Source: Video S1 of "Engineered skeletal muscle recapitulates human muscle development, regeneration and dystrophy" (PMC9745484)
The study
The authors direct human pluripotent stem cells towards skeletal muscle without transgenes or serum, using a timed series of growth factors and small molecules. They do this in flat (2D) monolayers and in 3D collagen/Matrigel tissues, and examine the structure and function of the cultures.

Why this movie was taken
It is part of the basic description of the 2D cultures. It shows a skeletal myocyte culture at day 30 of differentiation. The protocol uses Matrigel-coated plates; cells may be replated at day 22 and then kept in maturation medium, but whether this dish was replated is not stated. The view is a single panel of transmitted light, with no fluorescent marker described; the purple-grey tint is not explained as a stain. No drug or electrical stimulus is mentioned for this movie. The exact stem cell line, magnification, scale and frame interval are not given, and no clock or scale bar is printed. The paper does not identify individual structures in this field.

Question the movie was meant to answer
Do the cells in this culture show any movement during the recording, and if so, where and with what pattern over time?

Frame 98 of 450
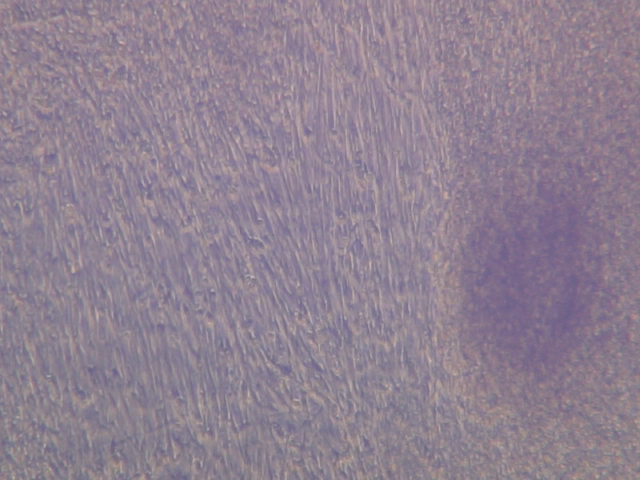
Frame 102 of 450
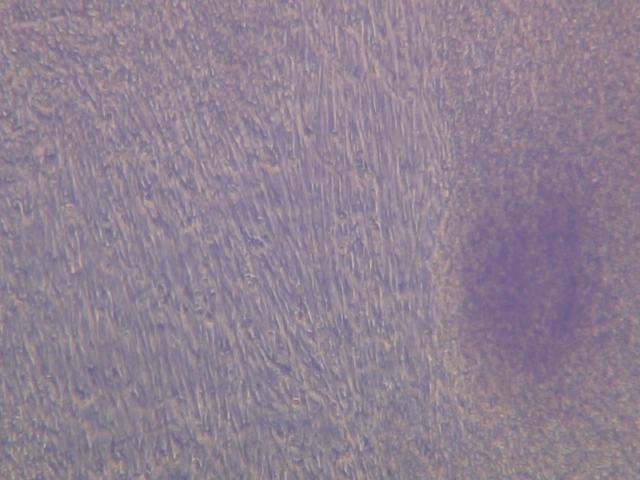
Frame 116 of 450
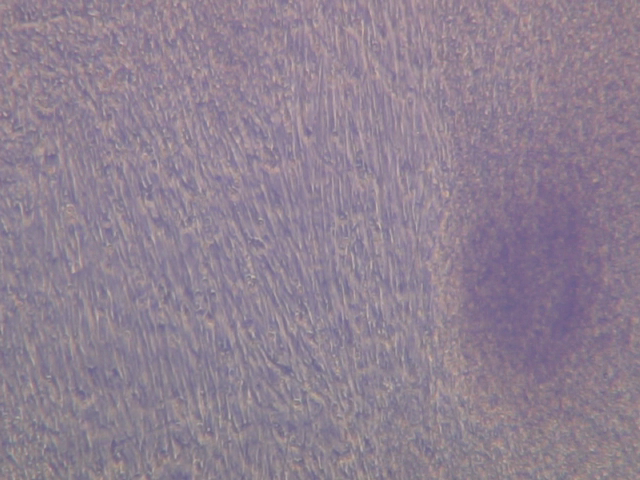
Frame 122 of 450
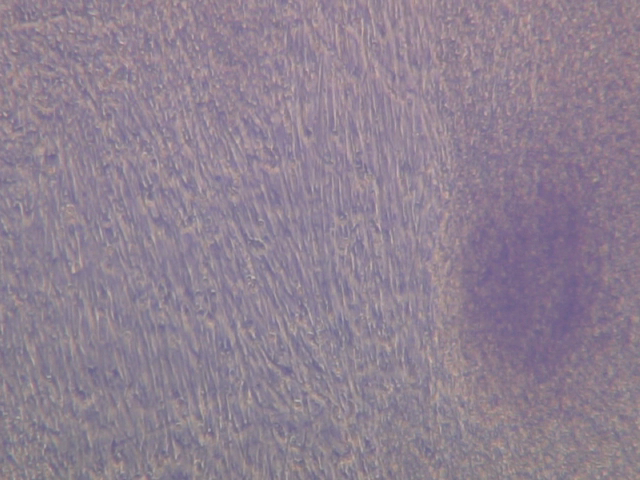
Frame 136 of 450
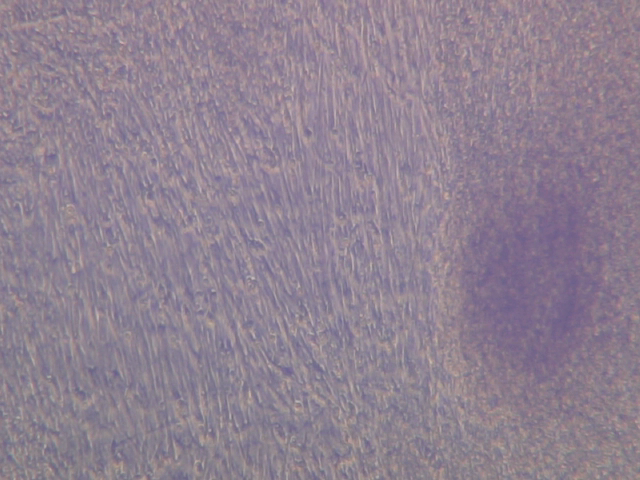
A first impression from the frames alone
Tissue turns around an almost still aggregate core during each contraction. Frames: in both events the near border moves with the sheet away from the lower edge, the core barely moves and the tissue beyond moves the opposite way; all return along their paths. A simple one-axis pull does not predict opposite motion on the far side. Inference: the aggregate may be a firm hub turned by one-sided shear, or a second group of cells on the far side may pull in the opposite direction. The first would make the aggregate a mechanical relay, the second would mean two coordinated contractile domains.

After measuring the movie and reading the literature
Two sides of a cell clump move oppositely
In one dish of human muscle cells grown from stem cells, in both of two filmed contractions the tissue on one side of a dark clump moved up and about two video frames later the tissue on the other side moved down, while the clump's centre was first dragged along and then brought back.

Whether the tissue beyond the clump contracts actively cannot be tested here: no calcium, no myosin label, no cut. What follows concerns one field, two contractions.

The movie shows a dense sheet of elongated muscle cells beside a dark, thick clump. It contracts from about frames 96 and 385 and relaxes slowly. The first reader saw tissue turn around the clump, with opposite motion on its two sides.

The opposite motion is real. The near border moves up 2.8 pixels, the far flank down 1.5 to 2.2, against noise of 0.01 to 0.03. It holds in 11 of 11 rows in both contractions, whose maps are almost identical. Camera movement accounts for a fifth of it, and the genuine shake at the end carries every site together.

The picture of a turning hub is not supported. A solid turning body needs sideways motion matching its vertical motion; inside the clump the vertical gradient is 0.036 and its sideways counterpart 0.003. This is shear, and the band runs as strongly above the clump, more weakly below. The clump lies in the band and does not appear to organise it.

Timing separates the reader's two inferences, but incompletely. The far side's downward motion starts about two frames after the near side's upward motion, in 11 of 11 rows in both contractions at every threshold tried. A viscous relay would already have shifted it 0.3 to 0.4 pixel. Meanwhile the core is dragged up with the sheet and then brought back; its path fits both flanks together, not the near flank alone. Compression on the far flank develops only after that side starts down.

Several measurements speak the other way. Before moving down, the far flank is drawn 0.2 to 0.3 pixel toward the sheet, so it is coupled from the start. Relaxation is not consistently later there; the top rows relax earlier. A single pattern carries 96 percent of the motion, and a viscous relay fits the whole trace nearly as well as a delay.

A second, later, opposed contractile group partly beyond the frame remains the best account, at about 0.6, with a passive relay the main rival. The cause of the lag is unknown.

The paper uses this movie only to say that 2D cultures contract; its figures opened show none of this, and the other movies are rings. Regional differences in timing are known in cardiac sheets, so this is a new case of a known kind. Calcium imaging with a cut through the shear band would decide it.

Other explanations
1. Passive relay with viscoelastic or geometric lag (about 0.28). FOR: low-pass of near motion (1.6-5 frames) fits the whole trace about as well as pure delay, better below the clump; the far flank is drawn toward the sheet before moving down; mixed relaxation order. AGAINST: at the onset it predicts +0.40/+0.33 px on the far flank (frames 99/388) where +0.02/-0.10 were seen, and +0.66/+0.53 at the right edge where +0.24/+0.03 were seen. A slack link is less likely because the early leftward drag shows the link is already taut.
2. Out-of-plane roll of a thick mound seen in one focal plane (about 0.06). AGAINST: reversal also above and below the clump; lag. Not directly testable.
3. Firm hub turned by one-sided shear, the first reader's first option (about 0.03). AGAINST: shear rather than rigid turn; flanks out of step.
4. Camera, compression or duplicate frames (about 0.02). AGAINST: rigid fit 20%; shake looks different; frame differences non-zero through both onsets; event maps 0.998.
Why the late pull is late (conduction, neurons, stretch, a shared distant trigger) is unknown.

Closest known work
Nearest opened: PMC7511828 (passages), motion vectors in iPSC cardiomyocyte sheets. Same: within one sheet, motion starts at different places and times, not always in electrical order, and a region may be passively stretched. Differs: cardiac, no aggregate. LEFT AS NEW: only the case - opposed, lagged flanks across a clump in a human skeletal sheet, 1 field, 2 events.
PMC10730704 (passages): adherent human neuromuscular cultures with neural clusters; motor neurons drive synchronous muscle contraction, curare blocks. Differs: no displacement map in passages read.
PMC9377800 (passages): iPSC myofibres bundle onto shared attachment foci under tension. Differs: developmental tension, not contraction-by-contraction motion.
PMC4672046 and PMC9189389, passages: spontaneous contraction of PSC myotubes, no regional timing.
PMC7712960, PMC5760720: abstracts only.
Eight searches found no matching report; titles and abstracts only, so absence is weak evidence.

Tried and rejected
Rigid whole-field motion: rejected. Rigid turning of the aggregate: rejected. In-phase relay, far = -k x near: residual 0.31-0.35 px at the far flank, contradicted by onset. Viscous relay: fits the whole trace, mispredicts onset; kept as main rival. Peak locking as cause of flat onset: sub-pixel control recovers 0.1-0.2 px. Overlapping-block onset test repeated with non-overlapping blocks: held. Relaxation order as support for two domains: dropped, inconsistent by row. The earlier statement that the far flank was at rest until onset: withdrawn, it drifts left first. A check gave no output and was replaced. Upper-left jump in event 2 and left-site onsets not relied on.

